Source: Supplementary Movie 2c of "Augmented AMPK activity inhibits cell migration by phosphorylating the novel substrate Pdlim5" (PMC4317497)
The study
The authors work on the kinase AMPK and the actin-associated protein Pdlim5 in cultured mouse vascular smooth muscle cells, and test whether the phosphorylation state of Pdlim5 at serine 177 matters for cell shape and movement. They deplete the cells' own Pdlim5 with siRNA and replace it, by adenovirus, with an EGFP-tagged version: wild type, S177A (cannot be phosphorylated there) or S177D (designed to mimic phosphorylation).

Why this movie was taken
It is one of three matching films (a, wild type; b, S177A; c, S177D) of single-cell migration. This one is the S177D version. Cells were plated sparsely enough here to be seen individually, on a collagen-coated glass dish, with no AMPK activator; filming began 5 h after plating. Single panel, differential interference contrast (grey relief image); the EGFP is not shown. The caption gives one image every 5 min for 4 h in an incubator microscope; the file has 48 frames, but only about 21 look distinct, so the true step between frames is uncertain. No clock or scale bar is visible; dark corners are the edge of the illuminated field.

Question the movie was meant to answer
How do individual cells carrying S177D-Pdlim5 move and change shape over a few hours, for comparison with the other two versions?

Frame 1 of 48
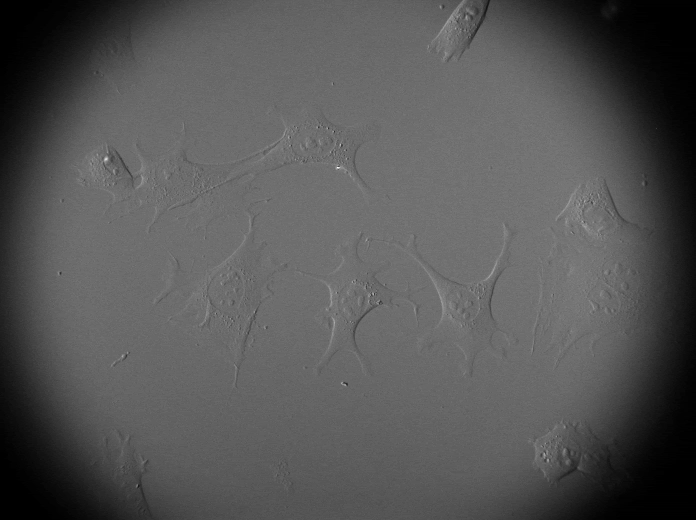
These are vascular smooth muscle cells that have had 5 h to attach to collagen and spread. Such a cell normally crawls by polymerising actin into a broad lamellipodium at one side, gripping collagen through integrin adhesions, and using myosin II on stress fibres to pull the body forward and release the rear. Pdlim5 is a PDZ-LIM scaffold that, in other work, associates with α-actinin on actin filaments. The experiment asks whether a permanent phosphate-like charge at S177, the site linked here to AMPK, alters that cycle without any AMPK activator.

The cells are well attached but mostly lack a single front. Several in the middle of the field are multipolar, extending three or more tapered arms from a body that holds the nucleus, its nucleoli and perinuclear granules. Their edges curve inward between arm tips, as expected when a contractile cortex is stretched between discrete adhesions. Broad, fan-like lamellipodia are scarce, although one cell on the right is spread wide and thin next to a compact, triangular neighbour, so shape varies within the population.

The arms could be competing protrusions or tails that failed to retract; a still cannot distinguish these. Nor can it attribute the shape to S177D, since EGFP is not shown and the comparison lies in the companion films.

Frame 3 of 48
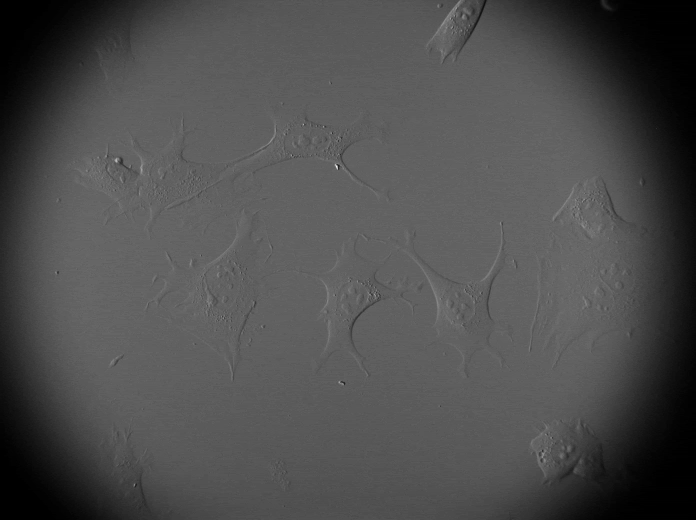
The cells are remodelling their arms while most bodies stay put: most nuclei scarcely shift, so protrusion is barely becoming translocation. This begins to answer whether the arms are protrusions or tails, and both kinds appear to be present. The upper bridging cell lengthens its lower right arm, which briefly carries a small fan at its tip, as expected if local actin polymerisation is advancing it. The edge between its two right-hand arms becomes more deeply curved, consistent with cortical tension between separated adhesions.

In the three-armed cell, the upper right arm instead thins and its paddle-like tip narrows to a thread still reaching almost as far. The tip probably remains anchored while the lamella around it withdraws. The left-hand multipolar cell is the exception to the stillness: it broadens its upper arm into a thin lamella and its nucleus moves roughly a sixth of its own length toward that arm. It also adds short projections on its left side, so this is a weak front at best. The small compact cell at far left also flattens.

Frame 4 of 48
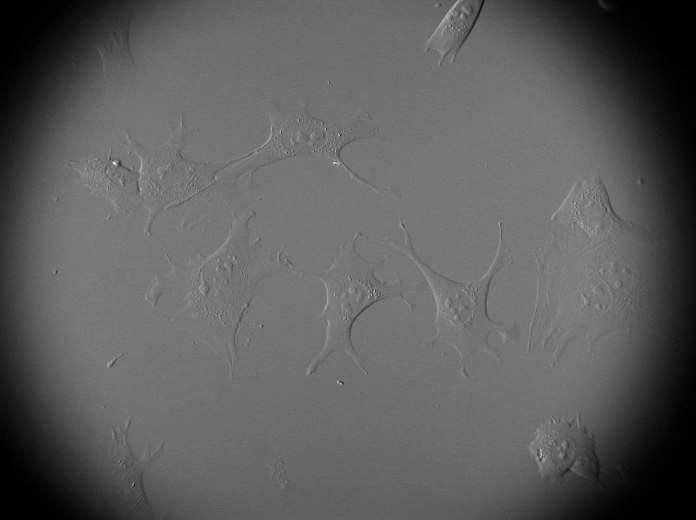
The cells keep swapping protrusions with little movement: most nuclei hold their places while arms gain and lose lamella, and only the left multipolar cell's nucleus still creeps toward its upper arm. In the three-armed cell, the thinned upper right arm keeps its anchored tip, and a thin web of lamella now spreads from the outer side of its shaft. That suggests actin polymerisation can restart along an arm that had been withdrawing, so my split of arms into protrusions and tails was too rigid. Its upper left arm reaches slightly further.

Elsewhere, protrusions are withdrawing. The left multipolar cell's branched left projections give way to a short, ruffled paddle, while a short process on its right side spreads along a fine thread that already joins it to the middle cell. The middle cell's lower left arm narrows from a splayed end to a thick, blunt tip, probably as its lamella is pulled in by contraction. The bridging cell's lower right arm is still advancing.

Sites of growth and withdrawal coexist within single cells, so pulling forces probably still largely cancel.

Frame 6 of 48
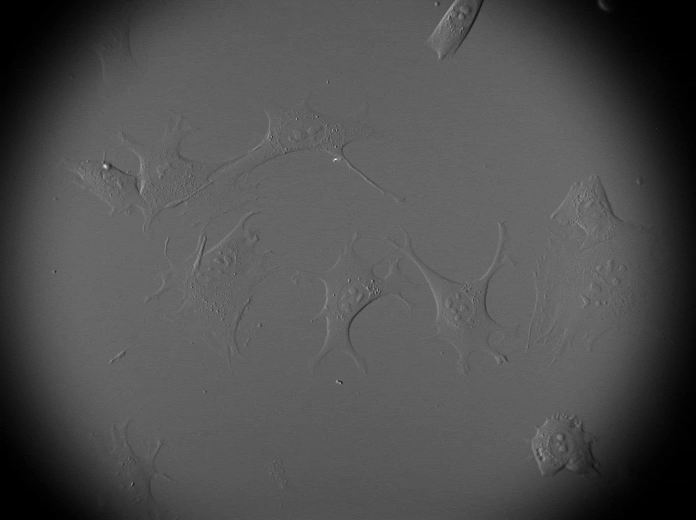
The cells keep reworking individual arms without most of them committing to a front. The left multipolar cell is the partial exception: its nucleus has now moved close to half its own length toward its upper arm since the start, while the other nuclei still barely shift. The three-armed cell's upper right arm thickens along its shaft while its tip stays put, so cytoplasm and probably new actin refill an arm that had thinned over a persistent adhesion. The web beside it shrinks to a small spur, and the ruffled lobe at the lower right narrows into a blunt, thickened tip, probably a lamella that folded back and contracted for lack of firm adhesion.

The left multipolar cell swaps its ruffled paddle for slender branches, raises a ridge beside its nucleus and tightens its upper arm along a sharp edge. The middle cell's blunt lower left tip flattens and splays again, so the withdrawal I described earlier was brief. The bridging cell's lower right arm reaches slightly further, making it the most persistent protrusion. Near the top edge, the elongated cell draws its prongs into a single point.

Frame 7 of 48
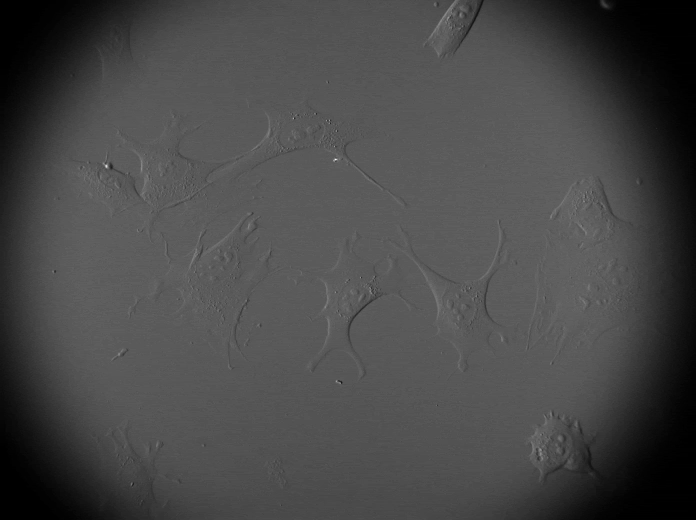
The cells are still withdrawing and rebuilding protrusions around nearly stationary nuclei, and this step shows contraction most clearly at the periphery. In the compact cell at the lower right, the smooth left margin becomes scalloped between short points, and its lower left corner draws out into a narrow tail. Cortex is probably being pulled inward between small sites that still grip the collagen. Ruffling could add to the spikes along its top. A second, smaller body tucked under its right side is drawn out into a tail of its own, and is probably an abutting neighbour rather than part of the same cell.

In the three-armed cell, the lower left foot gathers into a rounded bulb with a fine thread beyond it, probably a retraction fibre. The thick lower right tip shrinks to a small curled lobe, which supports the earlier reading of a poorly anchored lamella. Its upper arms keep their reach.

Protrusion continues elsewhere: the left multipolar cell's side branch reaches further even as its hooked upper tip becomes blunter, and the bridging cell's lower right arm still creeps outward. Local turnover therefore continues without a shared front.

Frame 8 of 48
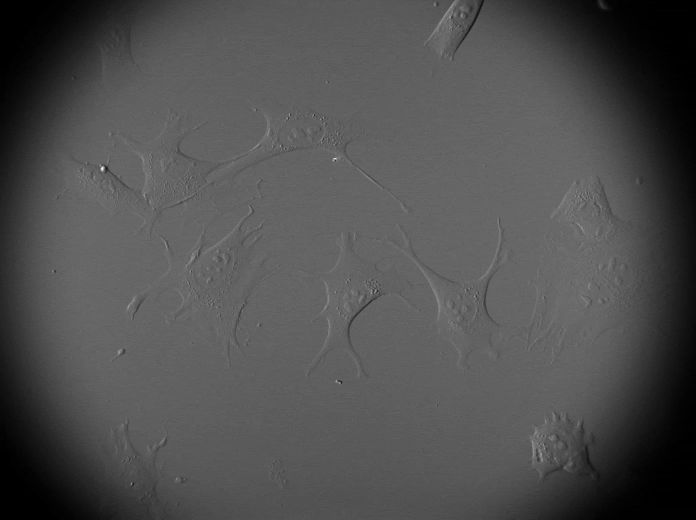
The cells are re-spreading some edges that had just contracted, while their nuclei stay almost in place. In the three-armed cell, the rounded lower left foot flattens into a thin, uneven margin, and faint lamella replaces the curled lobe at lower right. The retraction I described there was therefore brief: enough adhesion probably survived for actin polymerisation to push the membrane out again.

The left multipolar cell does the reverse on its side branch, where several slender twigs consolidate into one thick paddle on a narrow stalk. Cytoplasm has probably gathered there as the finer projections withdrew, although folding of a lamella would look similar. Its blunt upper arm redivides into pointed prongs, and the small far-left cell extends a thin, tapered edge outward.

The bridging cell's lower right arm creeps on slightly, still without drawing the body after it. The compact cell keeps its scalloped, spiky margin, so that shape is more than a momentary contraction.

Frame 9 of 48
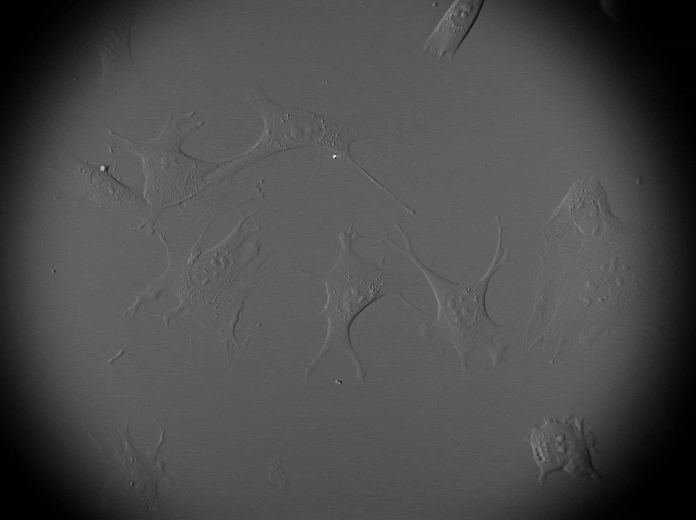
The cells are still redistributing protrusion among many sites, with nuclei nearly fixed. The bridging cell adds a competing one: a thin, blunt lamella now reaches outward from its upper left corner, on the side opposite its slender lower right arm, whose tip creeps on a little. Actin polymerisation at both ends would put the cell under opposing traction, which probably helps explain why the long-advancing arm has not drawn the body after it.

The left multipolar cell's thick side paddle opens into a thin web between branches, so the gathering I described was brief and the stalk had kept enough attachment to re-spread.

The three-armed cell's lower left foot narrows to one point while a ruffled lobe reappears at lower right, making that edge unstable rather than a developing front. In the compact cell, the left margin smooths again while the top spikes remain; the lasting feature I noted is therefore mainly the spiky top, not the whole scalloped outline.

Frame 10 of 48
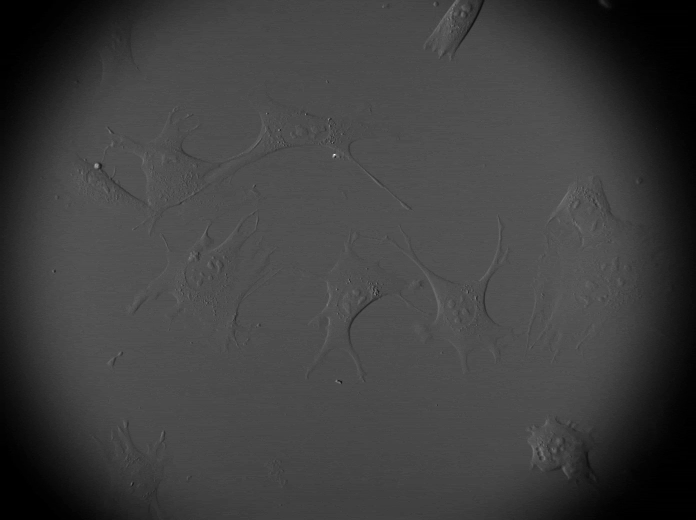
The cells withdraw several recent extensions in this interval, while their nuclei remain nearly fixed. The bridging cell pulls back the blunt lamella at its upper left corner, and the tip of its lower right arm slips back slightly. That small retreat ends the arm's run of steady advance for now, and weakens my suggestion that sustained pulling from opposite ends was holding the body in place. Neither protrusion is firmly established.

The left multipolar cell's side web also collapses into a narrower single arm, probably as membrane between weak adhesions is drawn in. The compact cell loses its lower left tail, leaving a rounded corner, which suggests that an adhesion there released, yet the body makes no clear advance.

Protrusion persists locally: the middle cell raises a small lobe beside the three-armed cell's left arm, where contact is possible but not proven. The three-armed cell's lower right lobe flattens into thin points, continuing its unstable turnover.

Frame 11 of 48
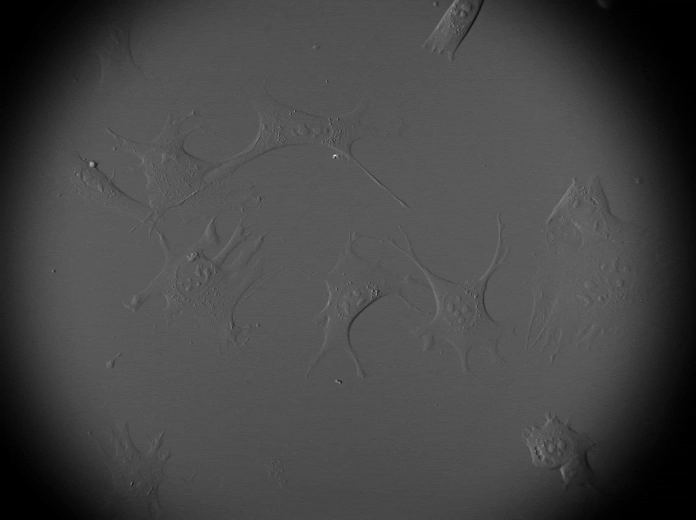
The left multipolar cell makes the clearest body movement yet: its nucleus shifts about a quarter of its length toward the small far-left cell in this one step, while most other nuclei stay in place. On the side it is leaving, its hooked upper arm and the margin beside it resolve into several straight, finger-like prongs. Some are probably drawn out as thin lamella clears from between tips that still grip, although one broad upper prong enlarges and is probably growing. The fine thread from its right side to the middle cell stays in place, and its left arm ends in a blunt, ruffled tip.

The compact triangular cell on the right sharpens its upper edge into two corners with a notch between them, and its left side straightens. Cortical tension drawing membrane between adhesions would explain this, while its granules scarcely move.

The three-armed cell's lower margin now curves between discrete points, as if recently spread lamella were tightening between them. The compact cell at lower right shifts slightly away from the smaller body below it, which rounds up and stands out more clearly behind a curved boundary, as an abutting second cell would. The bridging cell's long arm keeps almost the same reach.

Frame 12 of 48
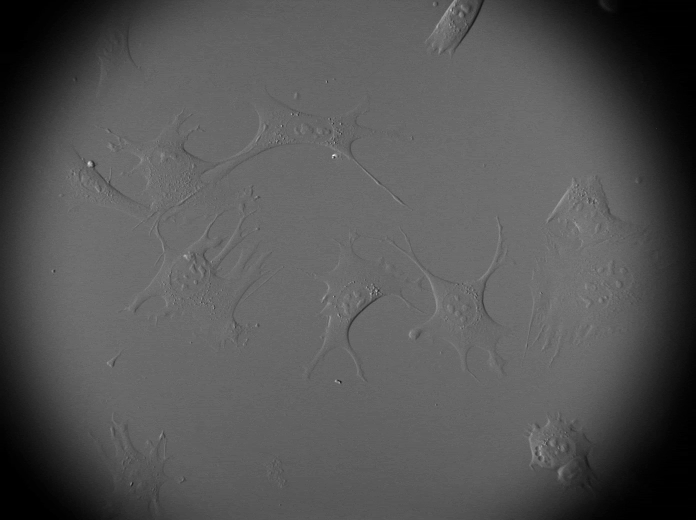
The cells are mostly tightening and withdrawing thin extensions, and most nuclei stay in place. The left multipolar cell again moves, its nucleus shifting slightly further toward the far-left cell as straight prongs lengthen on the side it leaves. Its blunt left tip flattens, and the fine thread to the middle cell becomes very faint without clearly breaking. Protrusion, withdrawal and a little translocation therefore coexist in this one cell.

In the bridging cell, faint lamella at the upper corners gives way to sharper points with inward-curving edges, probably because cortical tension draws membrane between surviving adhesions. Its long lower right arm holds its reach.

The three-armed cell gathers its lower left lobe into a rounded bulb on a short stalk, as if its grip there weakened, while a lower right point thickens. The compact cell keeps short spikes around its margin, and the rounded body below it bulges further beyond the curved boundary between them. That body is probably a neighbour changing shape, so it should not be read as the compact cell withdrawing its rear.

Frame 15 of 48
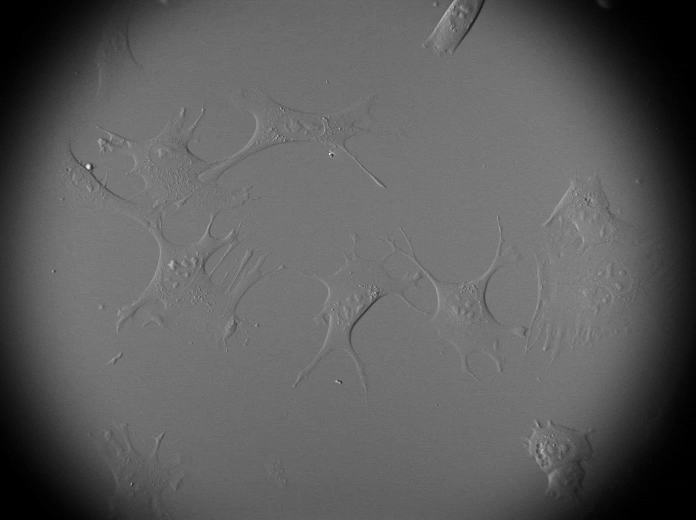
The cells continue to shift protrusion between sites, and the clearest reversal is in the bridging cell. Its long lower right arm, the most persistent until now, shortens markedly, leaving a straight, blunt-ended shaft. A fine thread still ran ahead of the thick shaft before the last step, so the tip adhesion probably gave way under contraction. Meanwhile a thin fan spreads from its upper right corner, a new site of probable actin-driven growth.

The left multipolar cell makes the main new contact. Its upper left arm meets the tapered process of the far-left cell, and the two line up as one smooth arc, while its nucleus moves further that way. The join could carry tension between the cells, though a membrane boundary cannot be seen. Its fine thread to the middle cell is also clearer again.

The three-armed cell absorbs its lower left bulb, then extends a paddle-tipped arm on the opposite side, up to the margin of the widely spread neighbour. Contact there is likely but not proven. The middle cell lengthens both lower legs. Most nuclei move little, so short-lived protrusions still produce movement mainly in one cell.

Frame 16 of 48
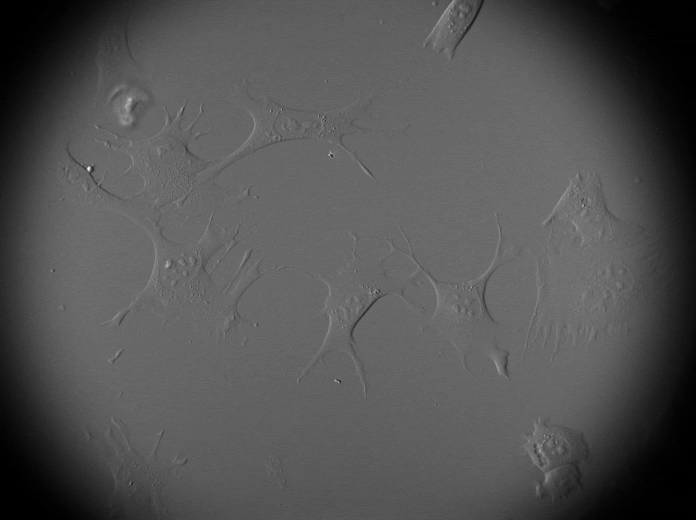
The three-armed cell gives up its newest arm: the paddle that reached the widely spread neighbour is withdrawn, and a thick, pointed lobe now stands at its lower right. If the two cells touched, the contact did not hold. Contraction has probably drawn cytoplasm into this lobe, although a folded lamella would look similar. Its two upper arms and slender lower left thread remain, so the nucleus stays nearly in place.

The bridging cell's lower right arm shortens further, showing that its retreat continues beyond one abrupt release. The upper right fan I described does not develop into a broad front; a faint strand runs beyond it toward the elongated cell, but its origin is unclear.

The left multipolar cell keeps its fine link to the middle cell while its lower left arm narrows to a sharper tip. The compact cell loses its upper right spike. The body below it puts out a small lobe of its own and has its own granular centre behind a sharp, curved boundary, which makes it a second, abutting cell rather than a tightened rear.

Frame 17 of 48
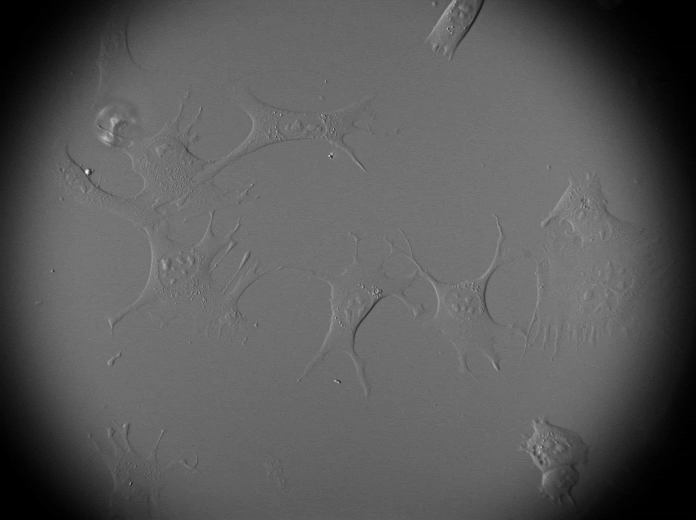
The attached cells continue to exchange protrusions around nearly fixed nuclei. The three-armed cell shrinks its thick lower right lobe to a small pointed tip and extends a thin process from its right flank to the margin of the widely spread neighbour. It therefore probes the same gap again after withdrawing its earlier paddle, though contact is still unproven. The middle cell gathers its fine right-hand process into a thicker arm with a blunt tip, probably as actin and cytoplasm fill it.

The bridging cell's lower right arm shortens again, and the faint strand beyond its upper right corner is no longer visible.

The largest displacement belongs to a rounded, out-of-focus body at upper left, which now overlies the adjacent cell's left prongs. It is probably a loosely attached or floating cell that drifted rather than crawled. One prong shows through it, so the other's apparent loss may be masking; a short upper prong, away from the body, does withdraw.

The compact cell and its lower neighbour keep the boundary between them, and the neighbour withdraws its small lobe, so each remodels its own margin.

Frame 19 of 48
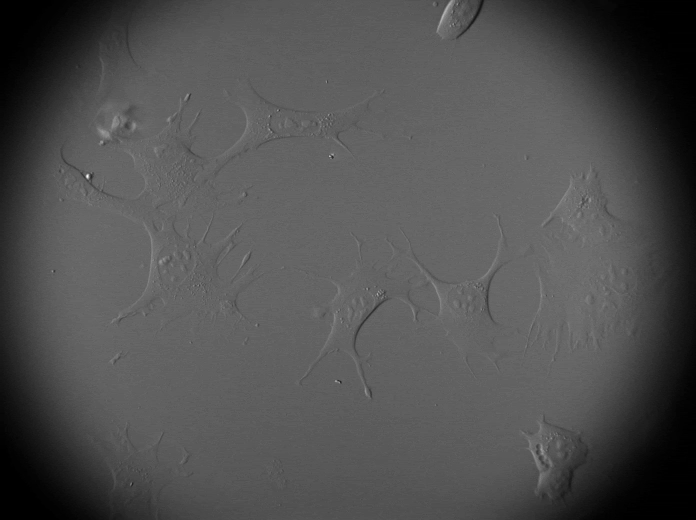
The elongated cell at the top edge gives the most abrupt withdrawal so far: its pronged end holds at first, then pulls back and becomes smooth and round. Remaining adhesions probably failed under contraction. This could be a migrating cell's rear letting go or the start of whole-cell rounding; its far end lies outside the field, so the frames cannot yet separate them.

The three-armed cell again fails to keep its reach toward the widely spread neighbour. The right-flank process briefly forms a blunt paddle there, then disappears, while the thick lower right tip thins. Its thin upper right web still extends across the gap, however, so protrusion continues nearby.

The bridging cell shortens its lower right arm further as its upper right corner draws into a longer, fine projection. The middle cell raises a small rounded lobe on its left, and one lower leg ends in a thickened bulb. The groove between the compact cell and its lower neighbour becomes shallower as both flatten against each other, but the boundary can still be traced. Most other nuclei remain nearly fixed.

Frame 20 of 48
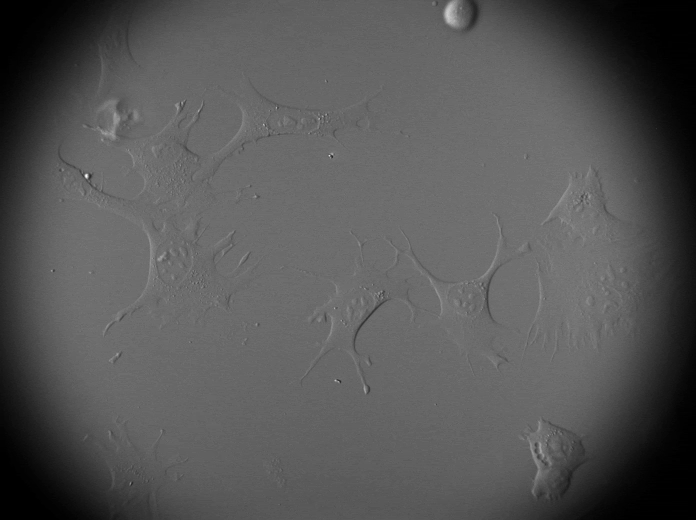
The elongated cell at the top edge rounds into a smooth, tall sphere, the largest shape change so far. The pull-back of its pronged end was therefore probably the start of whole-cell rounding, not a migrating rear. Adhesions were probably released while cortical actomyosin tightened, as in many cultured cells entering mitosis. Chromosomes cannot be resolved, so simple detachment or early death remains possible; division into two daughters or re-spreading would help decide.

The other attached cells keep their nuclei nearly fixed in this step. The three-armed cell condenses its upper right web into a branch with a blunt tip at the widely spread neighbour's margin, probing that gap again, while its lower right edge thickens into a forked, folded tip. The bridging cell nearly absorbs its lower right arm, ending that long retreat. Its nucleus now lies about half a nuclear length from where it began, on the side away from that arm, so the arm ended as a trailing tail on a slow body movement. The middle cell's small left lobe spreads into a ruffled one, so protrusion simply starts elsewhere.

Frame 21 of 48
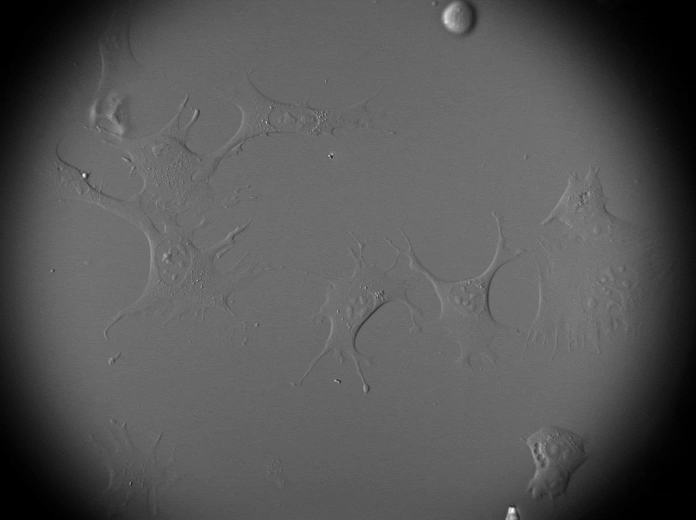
The rounded cell at the top edge stays a smooth sphere with no furrow or blebs. This remains compatible with mitosis, and the absence of blebbing gives little support to early death, though simple detachment is still possible.

The attached cells continue local turnover around almost fixed nuclei. The left multipolar cell turns its forked right-side branch into one longer, pointed arm while the leaf-like branch beside it thins to a thread; actin growth has probably continued on one as the other collapsed. Its lower left arm unfolds and smooths, and its fine link to the middle cell persists.

The three-armed cell loses its forked lower right tip, leaving low lobes with a curved edge between them, and the middle cell flattens its ruffled left lobe. Both are again brief protrusions. The compact cell now draws in its upper spikes, so the spiky top I called lasting was temporary too; cortical tension probably smoothed that margin without moving the body.

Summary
These smooth muscle cells crawl by assembling actin at protrusions, gripping collagen, and contracting the body forward as the rear releases. Here protrusion ran at many sites at once and net movement stayed small. All 48 frames differ, so 5 min per frame (235 min in all) fits the stated 4 h.

From 0 to 100 min (frames 1-21), most cells remodelled several arms within one or two frames. The bridging cell's lower right arm advanced until about 40 min, then retreated as a tail. The left multipolar cell's nucleus moved about one nuclear length toward the far-left cell, to which its arm joined near 65-70 min, and then turned back. By the end it lay about 1.4 nuclear lengths from its start, in a different direction.

The later frames are dominated by rounding and division. The top-edge cell stayed spherical from 95 to 145 min, furrowed at 150 min (frame 31) and re-spread as two abutting cells. The compact cell, which has a separate neighbour beneath it, rounded by about 120 min and split near 170 min (frame 35). The bridging cell moved about 1.5 nuclear lengths toward the top edge, rounded at 170 min, recoiled along its remaining arm, then furrowed and blebbed at 200-210 min (frames 41-43) before spreading as probably two cells. The widely spread cell rounded at about 200 min and had not divided by the end.

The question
Partly answered. S177D cells here keep multipolar shapes with tapered arms and inward-curving edges, and broad, stable lamellipodia are scarce. The middle, three-armed and triangular cells end within roughly half a nuclear length of where they began; even the left multipolar and bridging cells move only about one and a half. In the matching wild-type film, several cells cover roughly two nuclear lengths or more in the first 100 min, one behind a broad lamella with a trailing tail, though another hardly moves. Protrusion in S177D cells is therefore active but poorly converted into migration. Other work reports fewer lamellipodia, jagged edges and enlarged peripheral adhesions in S177D cells [PMC8342753]; competing, firmly held arms would fit.

One field per version, with hidden EGFP, cannot prove that S177D causes the difference.

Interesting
1. S177D cells still enter mitosis, divide and re-spread: three cells round and split. The top-edge cell's smooth sphere was mitotic rounding, not death. Division also occurs in the companion films, so it is not special to S177D. A DNA label would time mitosis and test whether the mutation alters rounding or re-spreading.

2. The widely spread cell appears to hold two nuclei side by side (clear in frames 1 and 4) and later rounds without furrowing before the film ends. It may be a binucleate cell entering mitosis, or simply detaching. The two nuclei are fairly clear; the fate is unknown. A DNA label and longer filming would decide.

3. That cell also develops a row of parallel spikes along its lower margin (from about frame 11). When it rounds, one long strand at that margin stays attached briefly (frames 40-41), so at least some of these structures probably end at firm adhesions. Live F-actin and paxillin imaging would test this, and a myosin II inhibitor would test dependence on contraction.

